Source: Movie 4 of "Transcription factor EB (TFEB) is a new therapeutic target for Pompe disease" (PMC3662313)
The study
Pompe disease is a muscle disorder caused by lack of the lysosomal glycogen-degrading enzyme acid alpha-glucosidase (GAA). The authors film live single muscle fibres from GAA-deficient mice to study lysosomes and autophagosomes, and test what extra transcription factor TFEB does to them.

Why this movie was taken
It is a control without added TFEB. The fibre comes from the flexor digitorum brevis (foot) muscle of a 3-4 month-old GFP-LC3:GAA-/- mouse, electroporated with mCherry-LAMP1 and isolated 4-6 days later. Green is GFP-LC3, marking autophagosomes; red is mCherry-LAMP1, marking lysosomes. The caption says the fibre contains autophagic build-up, which the paper describes as clusters of LC3-positive autophagosomes. Single panel, time-lapse confocal microscopy, 72 frames. The printed clock runs 00:00 to 11:50, read here as hours:minutes (about 10 min per frame); the units are not printed. No scale bar.

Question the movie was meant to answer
How do lysosomes and autophagosomes behave over time in a fibre with build-up, and do they fuse with each other there?

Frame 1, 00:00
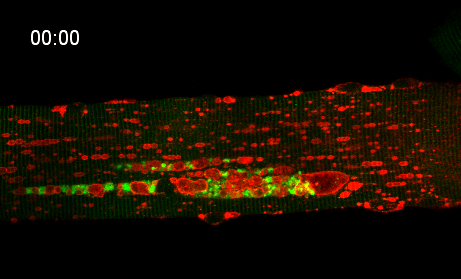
This is one living muscle fibre, a long multinucleate cell packed with myofibrils. Normally its autophagosomes, whose membranes carry LC3, enclose cytoplasm and some glycogen, then fuse with lysosomes. There GAA cuts the glycogen to glucose, and the emptied lysosomes can be reused. Without GAA, glycogen stays trapped and the lysosomes swell. In Pompe muscle, autophagosomes also accumulate, and the movie asks whether they still meet and fuse with lysosomes.

The disease is already well advanced here. Many LAMP1 lysosomes lie in rows along the fibre axis, as expected for organelles squeezed between myofibrils. The larger ones appear as rims around a dimmer lumen, probably full of glycogen. Others ring dark ovals at the fibre surface, probably nuclei. The GFP-LC3 vesicles are almost all confined to the build-up, an elongated core where they crowd among enlarged lysosomes, with one giant lysosome capping its end. Outside it the cross-striations remain regular, so damage to the contractile apparatus looks local.

Where LC3 and LAMP1 overlap beside the giant lysosome, the vesicles may have fused or may only be pressed together closer than the microscope can resolve. One frame cannot separate these; the test is whether LC3 vesicles merge into lysosomes and lose their signal over the coming hours.

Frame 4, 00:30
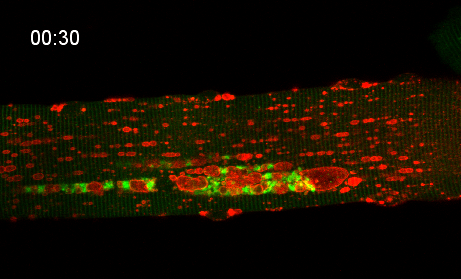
Neither the autophagosomes nor the lysosomes visibly fuse over this half hour, and the build-up behaves like a jammed mass. The same enlarged lysosomes keep their neighbours, the LC3 clusters stay wedged between them, and the LC3-LAMP1 overlap beside the giant lysosome keeps its shape. Beyond the core, recognisable chains of lysosomes hold their order between the myofibrils. Crowding probably limits movement, though ten-minute sampling would miss brief contacts.

The upper LC3 strand fades, but this is not evidence of clearance: its lysosomes and some surface nuclei dim too as the fibre shifts slightly through the focal plane.

The giant lysosome offers one hint of activity. A few tiny GFP-LC3 dots appear within its outline, and their positions differ between frames. They may be autophagic remnants moving in a fluid lumen, which would mean LC3 material had entered earlier. Because acid and proteases normally extinguish GFP, their persistence could reflect poor acidification or digestion, but vesicles just above or below the lysosome could look the same.

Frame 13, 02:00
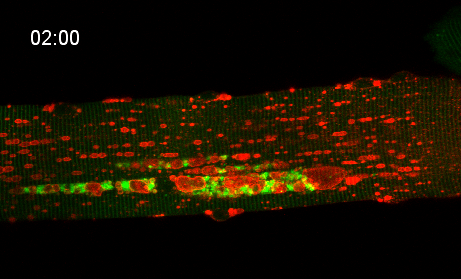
Over these ninety minutes the build-up keeps its layout but shows more LC3, not less. The autophagosome clusters stay wedged between the same enlarged lysosomes, yet from about 01:00 the area of bright LC3 grows by roughly a third, in the core and both arms. A net loss by fusion and digestion is therefore not what this section shows; more vesicles may be forming or coming into the optical plane. The LC3-LAMP1 overlap against the giant lysosome persists without spreading into it, though it shrinks a little toward 02:00.

The upper strand regains LC3 together with its LAMP1 rims, which supports the earlier reading that its fading was not clearance. Several changes fit a new optical plane: some surface nuclei enter or leave view, and the giant lysosome's outline shrinks. A thin LAMP1 streak with a few LC3 specks now extends past that lysosome along the fibre axis, probably revealing more of the build-up rather than new growth.

Tiny LC3 dots within the giant lysosome keep changing position through 01:40, consistent with undigested material drifting in its lumen, though overlying vesicles remain possible.

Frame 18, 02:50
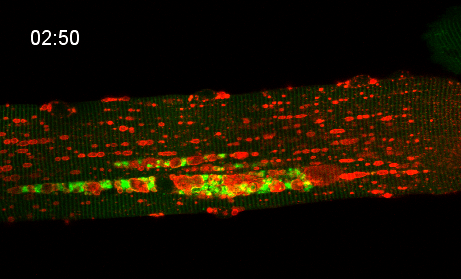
The build-up again shows no resolvable fusion event, and its LC3 keeps increasing. LC3 clusters remain wedged between the same enlarged lysosomes, while their bright area grows by about a seventh and a larger share of it lies over LAMP1, mainly in the middle of the core. There, autophagosomes may be packing more tightly against lysosomes, but a shifting optical plane could produce this without membranes merging. The overlap beside the giant lysosome does the opposite and contracts toward one junction; it shrinks as that lysosome leaves the plane, so this is not evidence of digestion.

The giant lysosome is probably not emptying. Its crisp LAMP1 rim gives way to a smaller, diffuse patch crossed by the fibre's striations, as expected if the section now grazes its membrane where it presses against myofibrils. A nucleus at the lower fibre surface loses its outline over the same period, supporting a focal shift.

Past this lysosome, the LAMP1 streak resolves into a tapered body and a chain of lysosomes with occasional LC3 specks, so the build-up apparently continues along an intermyofibrillar channel. The tiny dots within the giant lysosome become hard to find as its lumen leaves the plane. That weakens the case for vesicles lying on this side of it, but does not prove they were inside.

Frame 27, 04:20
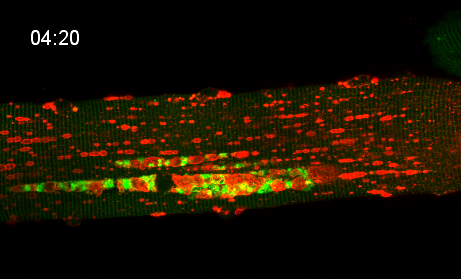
Lysosomes and autophagosomes coexist as neighbours for another ninety minutes, but the contact between them grows. In the upper strand, LC3 clusters and enlarged lysosomes keep almost the same alternating order. In the main core, bright LC3 again spreads slightly, and about 60% of the bright LC3 area now lies over LAMP1. The clearest case is the large lysosome beside the dark gap: at 02:50 its middle was mostly LAMP1, and by 04:20 the GFP-LC3 over it has risen by more than half while the surrounding sarcoplasm hardly changes. LC3 vesicles may be spreading over this lysosome or entering it without being quenched; no engulfment is seen, so a changed section could also explain it.

The dark gap interrupting the core excludes both markers and the striations throughout. It may be an internal nucleus, or a vacuole or glycogen-filled space without labelled membrane; its slight darkening does not decide between them.

The fibre also begins to shorten, by about 1%: striations draw closer together and lysosome rows converge while keeping their order. Beside a surface nucleus, one small LAMP1 body gains clear GFP by 04:20 as its LAMP1 also brightens, so it may have acquired LC3 or moved into focus. The giant lysosome remains a diffuse, striated patch, giving no new test of its contents.

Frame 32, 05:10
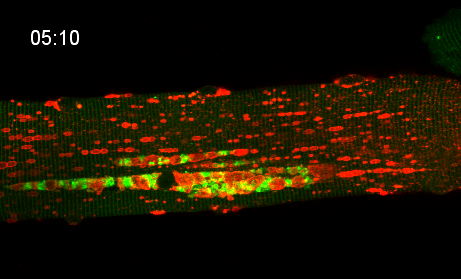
The build-up remains locked in place: in the upper strand, autophagosome clusters and swollen lysosomes keep their alternating order, and in the main core LC3 stays packed between the same LAMP1 bodies. No LC3 cluster is visibly taken up or extinguished, so another fifty minutes adds contact without resolvable fusion or clearance.

The clearest change is in the dark compartment interrupting the core. It goes gradually from a squarish gap to a smooth oval that slightly indents its neighbours. This favours a discrete, probably membrane-bounded body, such as an internal nucleus or a vacuole, over a simple space between lysosomes. It may be rounding up, or the optical plane may be approaching its middle. It still lacks a LAMP1 rim, so a typical lysosome is unlikely.

Near a surface nucleus, one isolated dot keeps both signals throughout. It could be an autolysosome that has not quenched its GFP, but autofluorescent lipofuscin, known in Pompe muscle, could look the same.

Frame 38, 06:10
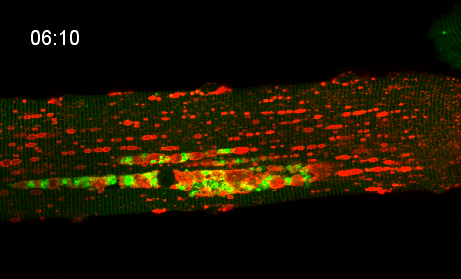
The main movement is now the fibre's own: it shortens by nearly 2% in this hour, faster than before. Striations draw closer together and lysosomes on both sides of the build-up converge in step, so myofibrils are probably carrying them passively. Tilt explains this poorly, because the fibre stays in the section along its length. The movie does not report whether this is active contraction, rigor or released tension.

The build-up shows no visible clearance. In the upper strand, autophagosome clusters and swollen lysosomes keep their alternating order, and LC3 in the main core stays bright between largely the same neighbours. Overlap of LC3 with LAMP1 broadens a little beside the dark compartment, but no cluster is visibly engulfed or extinguished, so closer packing or a new optical plane explains it as well as fusion.

Within the core, one large lysosome becomes more distinct, with a few LC3 specks across its profile. These could be undigested autophagic material in its lumen or vesicles lying against it. Its larger outline may be a deeper section through the same body rather than lysosomes merging.

The dark compartment changes from oval to a taller, blockier shape, so it shows no steady rounding so far. The isolated dual-signal dot disappears, but both its signals fade together and the adjacent surface nucleus also loses its outline, so this is not evidence that its GFP was quenched.

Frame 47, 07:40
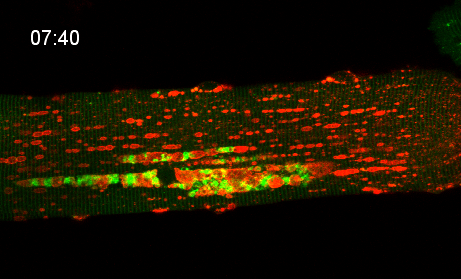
The fibre is not static: it shortens by another 2.5% in ninety minutes. Striations move closer together by nearly the same amount and lysosomes from both ends converge, which fits shortening of the sarcomeres better than drift or tilt. The lysosome chains keep their order, so they are carried passively.

Within the build-up, the two large round lysosomes beside the giant one keep their collar of LC3 vesicles, neither absorbing it nor visibly extinguishing its GFP, and the collar itself grows somewhat. In the core segment next to the dark compartment, LC3 and LAMP1 look patchy, but the extent of their overlap does not fall. On the compartment's other side, the large arm lysosome also remains covered by GFP-LC3. These contacts therefore persist for hours, whether as close packing or as slow, unproductive fusion.

Outside the build-up, a few small LC3 dots appear, mostly on or beside LAMP1 lysosomes. At an upper surface nucleus, a LAMP1 body at one pole brightens and gains GFP. Some new autophagosomes may be forming and docking there, although the nuclear profile widens too, so refocusing could contribute.

The dark compartment becomes more irregular without a lasting change in size.

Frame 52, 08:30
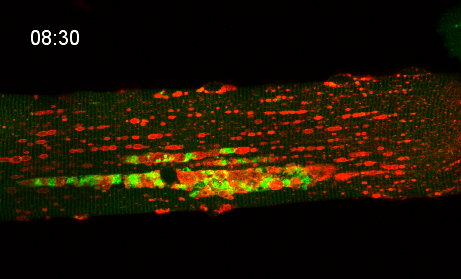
The fibre shortens by about another 1%, and the build-up's autophagosomes still show no resolvable delivery into lysosomes. LC3 vesicles keep their collar around the two round lysosomes beside the giant one, and the upper strand holds its order. The collar widens and overlaps more with LAMP1, but no cluster is visibly taken up or quenched.

The giant lysosome begins to come back into view: its LAMP1 patch brightens and regains a sharp edge on the side facing away from the upper strand. This supports the earlier reading that it had been cut at its margin rather than emptied, and the changing section probably exposes more of the collar too.

The tapered lysosome just beyond it changes from a long bar to a shorter, blunt head with a narrow tail toward the next lysosome in its chain. It may be deforming within its channel between myofibrils, but a tilted section could look the same, and neither fission nor fusion is evident.

At the upper surface nucleus, the dual-signal body at the pole flattens along the fibre edge while a neighbouring nuclear outline becomes clearer, so refocusing probably contributes. The dark compartment becomes a smoother oval about a tenth smaller, either shrinking or being cut farther from its middle.

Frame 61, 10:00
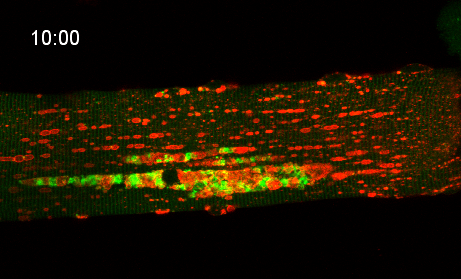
The fibre keeps shortening at a steady rate, by nearly 2% over these ninety minutes. Striations are closer together, lysosomes on both sides of the dark compartment move toward it, and one fibre edge just enters view. Tilt is now unlikely, since a fibre tilted enough to mimic the accumulated shortening would leave the section over much of its length. The lysosome chains move with the fibre and keep their order, as expected if myofibrils hold them passively. The cause, such as contraction, rigor or released tension, is not reported by these markers.

The build-up remains jammed: the LC3 collar stays around the same round lysosomes, the upper strand keeps its order, and no autophagosome cluster is visibly engulfed or extinguished. LC3 is not falling; its bright area rises slightly while the fibre background stays level, so any removal is matched by new or newly exposed vesicles.

The dark compartment shrinks by about a seventh and becomes rounder. Its neighbours may be closing in, or the section may be moving off its middle.

Outside the build-up, small LC3 dots become more common, most of them on or next to lysosomes. Beside an upper surface nucleus, lysosomes regroup into a compact body with GFP overlap, possibly an autolysosome that has not quenched its GFP.

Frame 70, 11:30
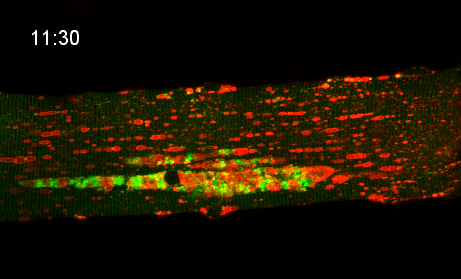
The build-up is still unresolved after eleven and a half hours: LC3 clusters remain bright between enlarged lysosomes, and the upper strand keeps its alternating order. In the main core, one round lysosome beside the giant one becomes less distinct as LC3 patches cover more of its profile, but those patches do not fade as expected after fusion and digestion.

The giant lysosome continues to regain a sharp LAMP1 outline and brightens. This supports the earlier view that it had left the focal plane rather than emptied. The LC3 collar at its near end does not spread through it; only weak GFP and rare specks lie over its far half. The lysosome chain beyond it fades to a diffuse streak while the tapered head stays bright, so the tail is probably leaving the plane rather than undergoing fission.

The fibre shortens by more than 1% through 11:20, then briefly lengthens by about as much at 11:30, as both its striations and its lysosome spacing show. The dark compartment contracts to a smaller, sharp-edged circle.

At the upper surface, a nuclear outline disappears while lysosomes line up along the fibre edge, probably because the fibre is rolling. Small LC3 dots keep accumulating outside the build-up, and about two thirds coincide with LAMP1. They could be vesicles touching lysosomes or poorly degrading autolysosomes; none is seen forming by fusion.

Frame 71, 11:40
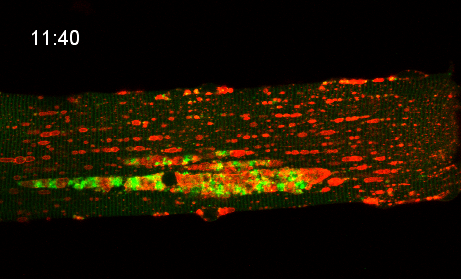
The fibre shortens by about 1% in ten minutes, cancelling its brief lengthening at 11:30, while the build-up inside it stays jammed. Lysosomes far from the left end are displaced most, the dark compartment and core move less, and the leftmost chain barely moves. The striations close up by a similar proportion, so this is a change in sarcomere length rather than simple drift. The fibre's cut-off or tapering right end also comes further into view. The lysosome chains keep their order as they are carried along, so this is passive movement, not transport.

The LC3 clusters beside the giant lysosome keep the same neighbours and brightness, with no visible fusion or clearance. The giant lysosome's interior brightens a little further with LAMP1, probably as the section grazes its membrane. Beyond it, the faint streak resolves into separate lysosomes, supporting the earlier view that the chain had left the plane.

At the upper surface, a dual-signal body now has a small LC3 dot beside it, so adjacent vesicles could explain some of that overlap.

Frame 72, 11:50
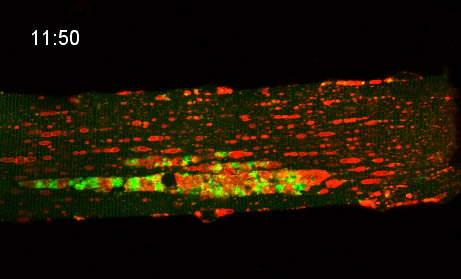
The fibre shortens by another 1% while the build-up inside it stays jammed. Lysosomes toward the right end and those around the giant lysosome move toward the middle, the dark compartment hardly moves, and the leftmost chains edge the opposite way. Since the start, the distance across the field and the striation spacing have both fallen by about 11%, so the sarcomeres themselves have shortened; neither drift nor tilt accounts for this.

LC3 clusters beside the giant lysosome travel with it, keeping their brightness and neighbours. A small lysosome below the tapered one gains a faint LC3-positive tip, but one frame cannot tell contact from fusion. At the upper surface, the LC3 dot is barely separable from its dual-signal body, so whether the two are adjacent or fused remains open.

Across nearly twelve hours, autophagosomes and lysosomes in the build-up touch without resolvable fusion or clearance. Bright LC3 has roughly doubled in area and a larger share of it overlaps LAMP1, so vesicles are accumulating or coming into view faster than any are removed. Brief fusions, or fusion into lysosomes that cannot quench GFP, could still escape this sampling.

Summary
In healthy muscle, LC3-marked autophagosomes deliver glycogen to LAMP1-marked lysosomes, where GAA digests it. Without GAA, lysosomes swell and autophagosomes accumulate. At 00:00 this fibre already has both: chains of lysosomes lie between largely regular striations, and an elongated build-up holds nearly all the LC3 vesicles, wedged among enlarged lysosomes. Through 11:50 the build-up keeps its overall layout, and the upper strand largely keeps its alternating order.

Three things do change. First, bright LC3 roughly doubles in area, and the share of it lying over LAMP1 rises from about 40% to 60-65%, mostly by 05:00. The early rise, from about 01:00 to 02:50, coincides with a focal shift; the slower later rise continues while the fibre background is level. Second, the fibre shortens by about 11%, slowly at first, fastest around 05:00-08:00, carrying organelles passively. Third, small LC3 dots appear outside the build-up from about 07:00, mostly on or beside lysosomes. The giant lysosome loses its crisp rim by 02:50 and regains an outline from about 08:30, probably because the optical section changes.

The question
The movie answers partly. Large lysosomes and autophagosome clusters in the build-up stay almost fixed as neighbours: frames 00:00, 02:50, 06:10, 10:00 and 11:50 show the same overall arrangement, and I saw no cluster clearly engulfed or cleared. LC3 accumulates rather than falls, so efficient fusion and digestion look unlikely here.

Absence of fusion is not proven. The best candidate is the large lysosome beside the dark compartment, whose middle carries little GFP at 00:00 but remains strongly LC3-positive from about 04:20 onward. That could mean vesicles packing over it, a new focal plane, or slow fusion into a lysosome too poorly acidic or degradative to extinguish GFP. The LC3 collar of the giant lysosome does not spread through it. Ten-minute sampling would miss brief contacts, and new autophagosomes could replace cleared ones. This is one fibre.

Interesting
A dark compartment interrupts the core throughout. It stays similar in size until about 07:00, then shrinks by nearly half to a sharp circle by 11:50. A smaller dark notch borders the left arm by 06:10. They could be internal nuclei, vacuoles or unlabelled glycogen pools; the shrinkage could be real, or the section could be leaving the compartment's middle. A DNA dye, glycogen staining and correlative electron microscopy would tell.

The late LC3 dots outside the build-up may be new autophagosomes docking on lysosomes, or poorly degrading autolysosomes. In the study's companion movie of a fibre without this build-up and without added TFEB, LC3 dots also appear on and beside lysosomes over ten hours, so stress in the isolated, imaged fibre may induce them. Autofluorescent lipofuscin, described in Pompe patients' fibres and in GAA-deficient mice (PMC3892035), could explain some dual-signal bodies. Unlabelled fibres, tandem-tagged LC3 and z-stacks would separate these.

The shortening is secure, because striation spacing and lysosome spacing fall together. Its cause is not: contraction, rigor, released tension or early deterioration are all possible. Calcium imaging, a myosin inhibitor and lower light exposure would separate these.

